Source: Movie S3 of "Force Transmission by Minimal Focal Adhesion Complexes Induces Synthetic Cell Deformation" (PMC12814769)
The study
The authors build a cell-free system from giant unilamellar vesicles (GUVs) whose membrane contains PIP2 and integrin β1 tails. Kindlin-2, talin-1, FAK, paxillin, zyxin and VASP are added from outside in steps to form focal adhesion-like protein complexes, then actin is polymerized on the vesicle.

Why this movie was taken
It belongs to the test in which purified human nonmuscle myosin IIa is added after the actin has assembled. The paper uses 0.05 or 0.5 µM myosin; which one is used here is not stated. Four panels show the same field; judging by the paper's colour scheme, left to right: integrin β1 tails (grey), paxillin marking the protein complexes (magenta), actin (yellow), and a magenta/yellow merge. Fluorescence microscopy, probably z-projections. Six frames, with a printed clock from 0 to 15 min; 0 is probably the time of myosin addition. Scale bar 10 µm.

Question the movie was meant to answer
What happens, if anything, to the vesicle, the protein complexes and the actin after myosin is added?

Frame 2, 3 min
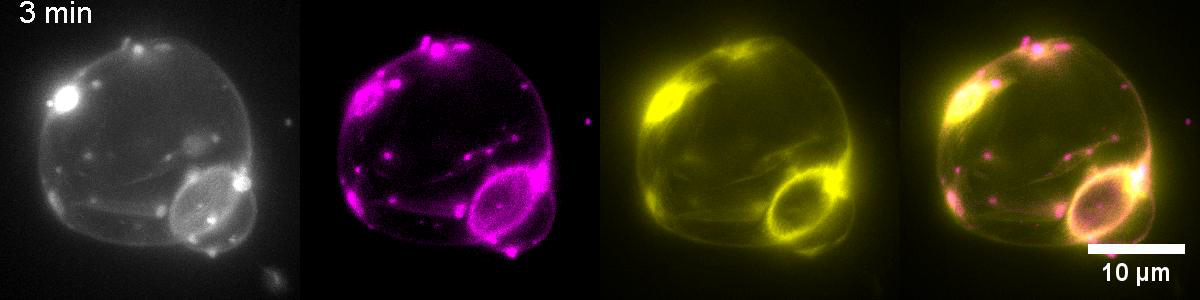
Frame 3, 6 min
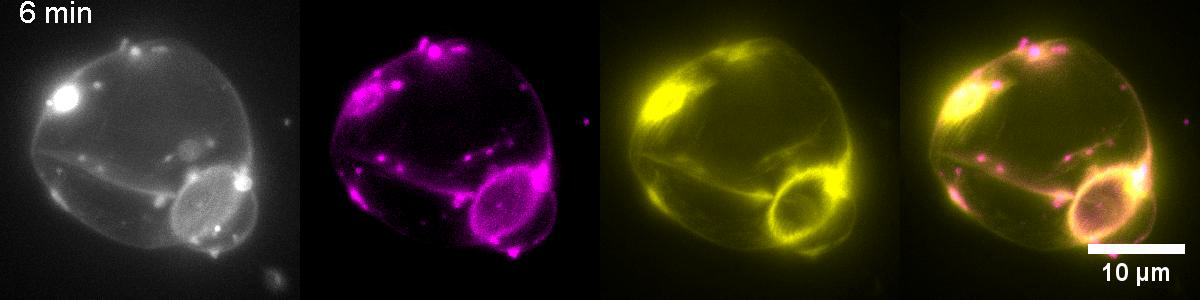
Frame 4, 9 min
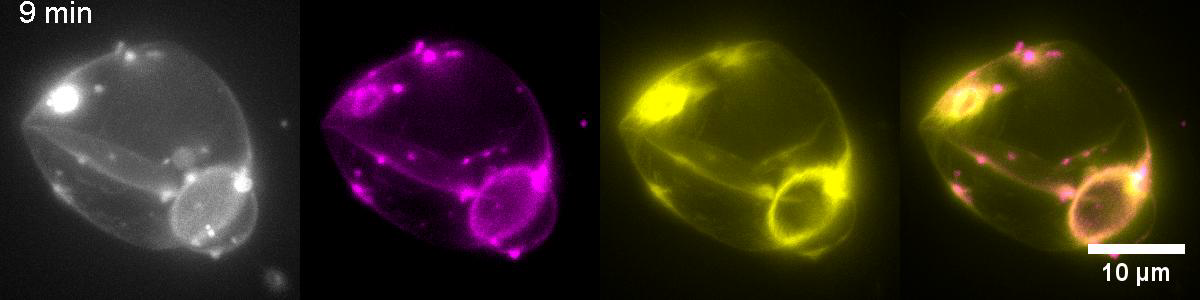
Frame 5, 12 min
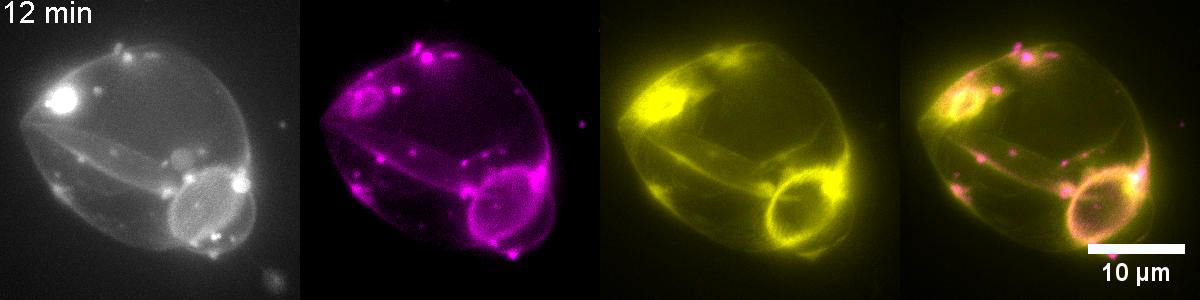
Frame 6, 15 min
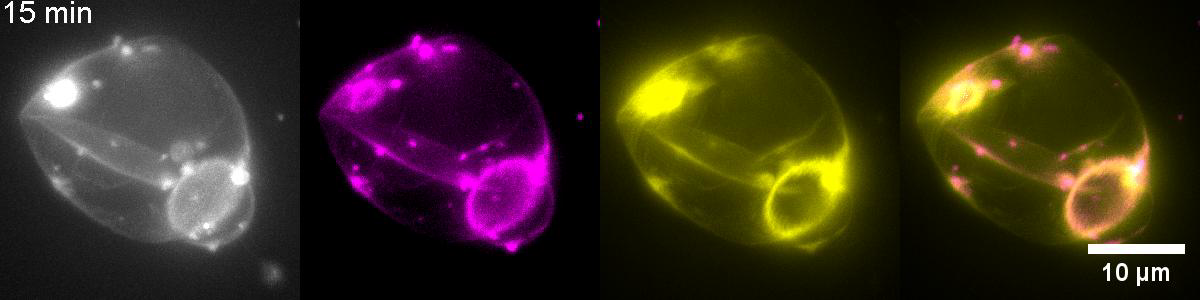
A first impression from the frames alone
A sharp vertex with two diverging ridges suggests that the coated vesicle folds like a thin elastic shell. Frames: from 9 min a point lies farther out than the original rim, with one straightened flank and two edges diverging from it. The pattern persists to 15 min. Established knowledge: a bare fluid bilayer has no in-plane shear rigidity and does not hold static facets, while thin elastic sheets form ridges and conical vertices. Inference: the coupled actin-adaptor layer may give the membrane shear stiffness, so contraction or volume loss buckles it as a shell. The strip could then be a facet between two ridges rather than overlapping membrane. Stiff bundles propping out the tip would be an alternative.

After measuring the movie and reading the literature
Contracting actin coat folds vesicle into point, creases
After myosin was added, a round artificial cell coated with anchored actin was drawn into a lasting pointed corner with a two-edged fold running from it, which fits, but does not prove, the crumpling already known for vesicles with a stiff actin coat.

The decisive tests of an elastic shell (a z-stack, a stiffness measurement, late actin removal, controlled deflation) cannot be run on these data. What follows is a shape observation in two myosin-treated vesicles and a judgement about mechanism.

A vesicle coated with anchored actin is round when the clock starts. At 3 min a band lies near its lower edge; at 6 min a ridge runs from a blunt corner on the left to the small compartment; by 9 min the corner is sharp and stays so to 15 min. Its interior angle is 107-110 degrees, against 132-135 for the sharpest left-rim bend earlier, and the tip lies 2.2-2.3 um beyond the original rim. The first reader was right, with three corrections: it begins by 6 min; only the lower flank straightens, and partly; and the two edges differ, one a bright crease and one a step.

The only other independent myosin-treated vesicle also shows corners joined by ridges, so the count is 2 of 2, one of them by eye. One anchored but myosin-free vesicle stays round by eye; an automatic comparison failed. The two unanchored vesicles pictured after myosin keep round integrin rims. These few controls suggest, without proving, that contraction and anchoring are both needed.

Is it a shell? Lasting corners joined by ridges are hard to hold in a bare fluid bilayer (established knowledge), and no tube or tether is seen at the tip. The corner appears to slide about 2.5 um in 3 min past complexes that hardly move, but registration is only good to about 1 um. Against a shell, actin is concentrated in the crease, as contractile cables on a softer membrane would give, and overall circularity did not fall by my threshold measure. The facet claim is unsettled: strip brightness of 1.3-1.4 times its surroundings fits a pleat or a tilted panel. The paper's recovery data show reduced mobility, not shear rigidity.

The paper already reports that the membrane crumples into folds where filaments connect condensates, and shows this vesicle in Fig 4b and d; no shell mechanics was found in it. The nearest opened work, PMC6301914, described anchored-actin vesicles crumpling like elastic shells in 2018, with cortex-free vesicles as contrast.

Verdict: a real feature, a plausible but untested mechanism, and a new instance of a known behaviour. The only fresh detail is the possible sliding vertex, in one vesicle.

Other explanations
1. Discrete contractile cables creasing an otherwise fluid membrane between anchors (closest to the authors' wording). For: the crease carries roughly twice the actin and paxillin of its surroundings and runs to the small compartment; paper says bundles thicken within folds. Against: a corner outside the original rim and two edges need more than one inward-pulling cable, though volume conservation could push the tip out. About 33%, overlapping with the best explanation.
2. Stiff bundle or actin patch propping out the tip. For: the saturated patch touches the tip by 9 min and could hide a bundle. Against: no distinct filament ends at the tip; tip actin 131-168 against saturated 255 in the patch; the corner is first seen at 6 min clear of the patch. About 9%.
3. Membrane tube or external tether: no thread or particle beyond the tip in any channel. About 2%.
4. Projection or focus artefact: affects the strip, not the outline corner. About 1%.
Strip as pleat or tilted facet: 1.3-1.4 times its flanks in integrin; both fit, since a wide-field z-projection cannot count layers.
Volume loss as sole driver: inner solution was 5-10 mOsm/kg below the outer buffer, which supplies slack; folding follows the stated myosin addition, but no deflation control exists.

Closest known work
Nearest: PMC6301914 (opened, passages), Adhesion of Active Cytoskeletal Vesicles, 2018. Actin cortex anchored via Ni-NTA lipid inside vesicles; under hypertonic deflation passive and active vesicles take shapes 'resembling a crumpling transition of an elastic shell', and the composite is called a shear elastic material; cortex-free vesicles deform in the ordinary way. Same: crumpling of an actin-membrane composite. Differs: cortex inside, osmotic drive, invaginations. Left as new: an external coat held by focal-adhesion-like complexes, folded after myosin addition, with a corner whose position shifts.
PMC11236970 (opened, passages): branched cortex behaves 'as an elastic sheet beneath the membrane'; cites 'Wrinkling of a spherical lipid interface induced by actomyosin cortex', 2015 (not opened). No corner with ridges in the passages read.
PMC12139798 (opened, passages): actomyosin liposomes, blebs rather than folds.
PMC6018151 (abstract only): free contractile actomyosin sheets buckle; no membrane.
PMC10983783 (abstract only): mobile d-cones in thin sheets, an analogue of a sliding vertex.
PMC12814769 (source, opened): crumpling and folds reported; no mechanical model found.

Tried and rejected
Threshold-based area (510 to 415 um2) discarded because brightness rises; outline area fell 4%. The automatic corner detector was rejected for S2 and S4 because it caught text, debris and inclusions, leaving those comparisons visual. Layer counting from strip brightness was undecidable. Tube, tether and single-bundle explanations checked and disfavoured. Searches for actin-shell buckling literature returned mostly unrelated engineering papers, so prior work outside the open index may be missed.

